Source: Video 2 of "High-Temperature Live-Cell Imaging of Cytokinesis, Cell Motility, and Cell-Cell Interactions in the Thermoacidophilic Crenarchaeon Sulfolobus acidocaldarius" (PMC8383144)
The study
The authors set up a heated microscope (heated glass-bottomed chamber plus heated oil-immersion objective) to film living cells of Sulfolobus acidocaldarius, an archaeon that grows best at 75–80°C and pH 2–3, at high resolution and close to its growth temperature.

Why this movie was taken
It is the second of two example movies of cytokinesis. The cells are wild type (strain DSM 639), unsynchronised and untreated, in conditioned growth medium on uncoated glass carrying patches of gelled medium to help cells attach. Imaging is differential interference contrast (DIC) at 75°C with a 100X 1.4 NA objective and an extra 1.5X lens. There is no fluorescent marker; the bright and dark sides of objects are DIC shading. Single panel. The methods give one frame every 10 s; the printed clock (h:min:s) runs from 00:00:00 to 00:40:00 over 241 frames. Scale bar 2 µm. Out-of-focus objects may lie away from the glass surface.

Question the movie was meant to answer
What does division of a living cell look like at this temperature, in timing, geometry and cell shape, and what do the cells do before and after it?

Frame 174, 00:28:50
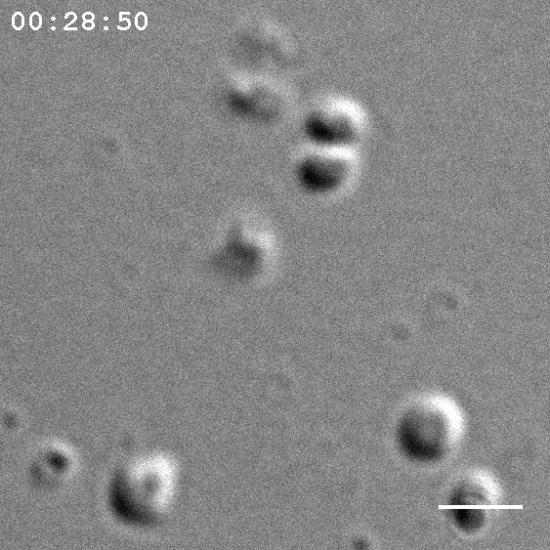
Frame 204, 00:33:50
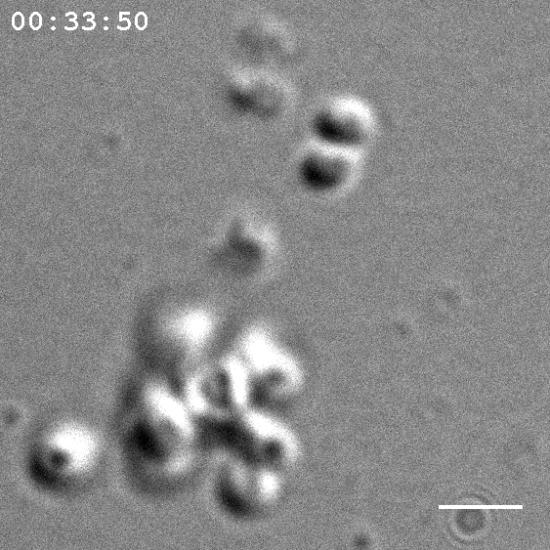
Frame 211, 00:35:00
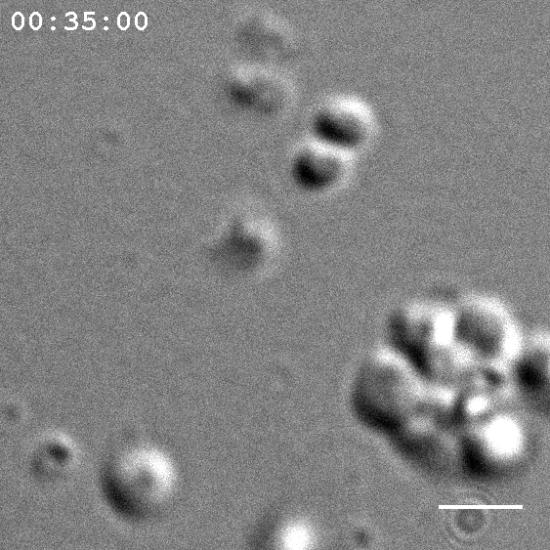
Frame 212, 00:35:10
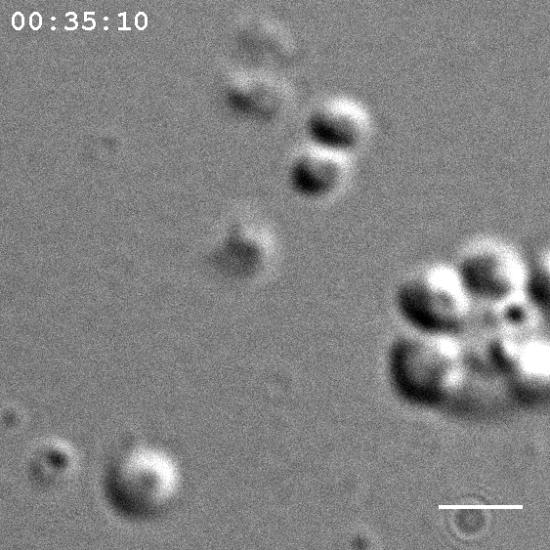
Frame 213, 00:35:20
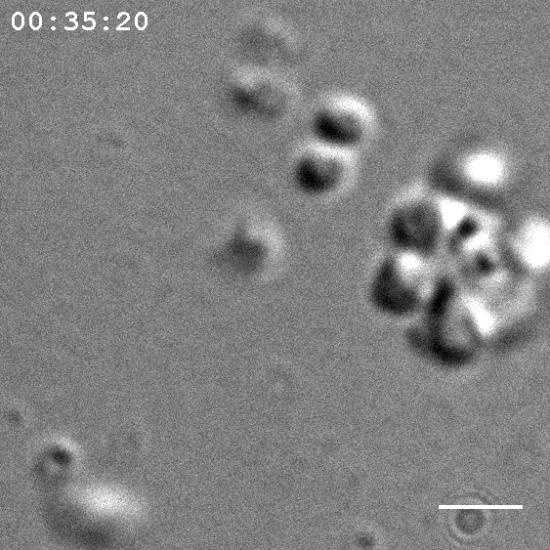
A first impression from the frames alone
Fast furrowing is followed by an eight-minute paired state with a flat, deep cleft. Seen: the cleft nearly spans the cell by 27:20-27:30, then the centres stay about 1.1-1.2 µm apart until 35:20. Visible furrowing took about 1.5 min, so most of the division time is an arrested-looking pair. Known: ESCRT-III constricts the membrane and the S-layer flattens it beside the furrow. Inference: a slow late step may set the release time, such as scission of a thin bridge, remodelling of a shared S-layer, or loss of adhesion between daughters. DIC cannot choose between these, and two cells held by the same surface would also look paired. Only one division was followed from start to finish.

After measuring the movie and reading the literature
Newborn archaeal sister cells stay paired eight minutes
In one filmed division of a heat-loving archaeon, the mother pinched into two in about two minutes, but the daughters stayed pressed together for about seven and a half minutes more and parted in the same ten seconds that a drifting clump of cells reached them.

Two tests that the mechanism needs could not be run: whether the sisters are still continuous during the wait (DIC has no label), and whether third-cell contact raises the chance of release (too few divisions). Cause is therefore untested.

What is seen is clear. The mother is unfurrowed at 25:40; a cleft is visible by 26:00 and spans the cell by 27:20-27:50. The dark lobes of the daughters then sit 1.14 ± 0.02 µm apart until 34:00. The wait is nearly flat, with a slight late widening, and includes a 12° turn and brighter cleft at 33:30 and a step to 1.24 µm at 34:10. The daughters part between 35:20 and 35:30.

The first reader left out the circumstance of release. A large drifting clump reaches the lower daughter in the same 10-s interval. The upper daughter moves about 1 µm away over two frames and 0.45 µm back as the clump retreats, while the lower hardly moves. This weakens the idea that the end of the wait marks completion of an internal step. It does not prove a push: contact and release cannot be ordered at this sampling, the pair began to change up to 2 min earlier, single cells passed close at frames 190 and 194 without effect, and the upper daughter moves 0.4 µm again at 219 unaided.

The wait varies in the other movies. In Movie 1 the sisters part after about 2 min with a neighbour touching, but the same neighbour had touched a minute earlier without releasing them. In Movie 5 two divisions in a crowded patch wait about 2 and about 7.5 min by eye. Thus 4 of 4 followed divisions pause, 2 of 4 for more than 5 min, and 2 of 2 outside a crowd part during contact.

The source paper already shows this cell. Figure 2C is the same division, with 02:00-08:00 greyed out, parting at 09:50 and a corner of the clump at 09:40. The text says daughters sometimes remain attached but generally detach at once, and times division at 116 s; it neither times the wait nor mentions the clump. The nearest other paper, PMC10017037, scored separation within 20 min of completed constriction and tied it to CdvB2 removal; the S-layer explains the flat furrow.

So the observation is confirmed, the interpretation partly supported, and the phenomenon is in the source figure. What remains as new is only the coincidence of parting with collision in two divisions, a weak lead.

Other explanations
1) Intrinsic slow scission of a CdvB2-rich neck, or the daughters' own motility, ended the wait and the clump is coincidental: about 45%. For: precursor changes at 202-206; unaided move at 219; the paper reports that 44 ± 10% of newborns move rapidly away from their sister; neck scission needs CdvB2 removal. Against: release shares its 10 s with clump arrival; no neck is resolved. 2) Scission already finished, sisters merely adhering (kiss-and-run contacts average 114 ± 105 s): not separable from a thin neck, compatible with either release cause. 3) Both daughters independently held by the glass: about 10%. For: each moves only about 17-24 nm per step, at tracking noise, and the joint-motion test is uninformative. Against: the upper pivots at constant spacing at 202. 4) Furrow still closing below DIC resolution: not excluded. 5) S-layer remodelling sets the wait: no evidence either way. 6) Drift, focus or duplicate frames: under 2%; measures are relative and frames differ.

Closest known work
Nearest: PMC10017037 (opened, passages): live S. acidocaldarius, cumulative plot of daughters separated within 20 min of completed constriction, 85.5% in control, under 8% with CdvB2ΔMIM2. Same: constriction and parting are distinct and lag by minutes. Differs: mutants and strain MW001, no collision in the passages read; I did not see the plotted curve. PMC7372223 (opened, passages): Figure 2B legend marks end of cytokinesis and cell separation separately in DSM 639. PMC12207459 (opened, passages): S-layer flattens the furrow. PMC11796394 (opened, passages): late-bridge block in Saccharolobus islandicus. PMC8383144 (source): Figure 2C. Left as new: only the coincidence of release with a collision, which is an untested lead.

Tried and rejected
Joint-motion test for tethering: correlation 0.19-0.37, explicable by shared tracking noise, uninformative. Automatic proximity mask: picks up the pair's own halo except at frames 211-213; other values discarded and contact judged by eye. Search for continuing closure: spacing nearly flat with slight late widening, cleft brightness level to frame 201 and then rising at 202 and 206. First tracking script crashed and was rewritten. A pair at 25:00 elsewhere in the field is seen in one frame only and was not counted. Movie 5 intervals are by eye, with shifts in the crowd, so not exact. Two searches for delayed or force-triggered separation in Sulfolobus found nothing closer. Not run: release rate with versus without contact, since too few divisions are available.

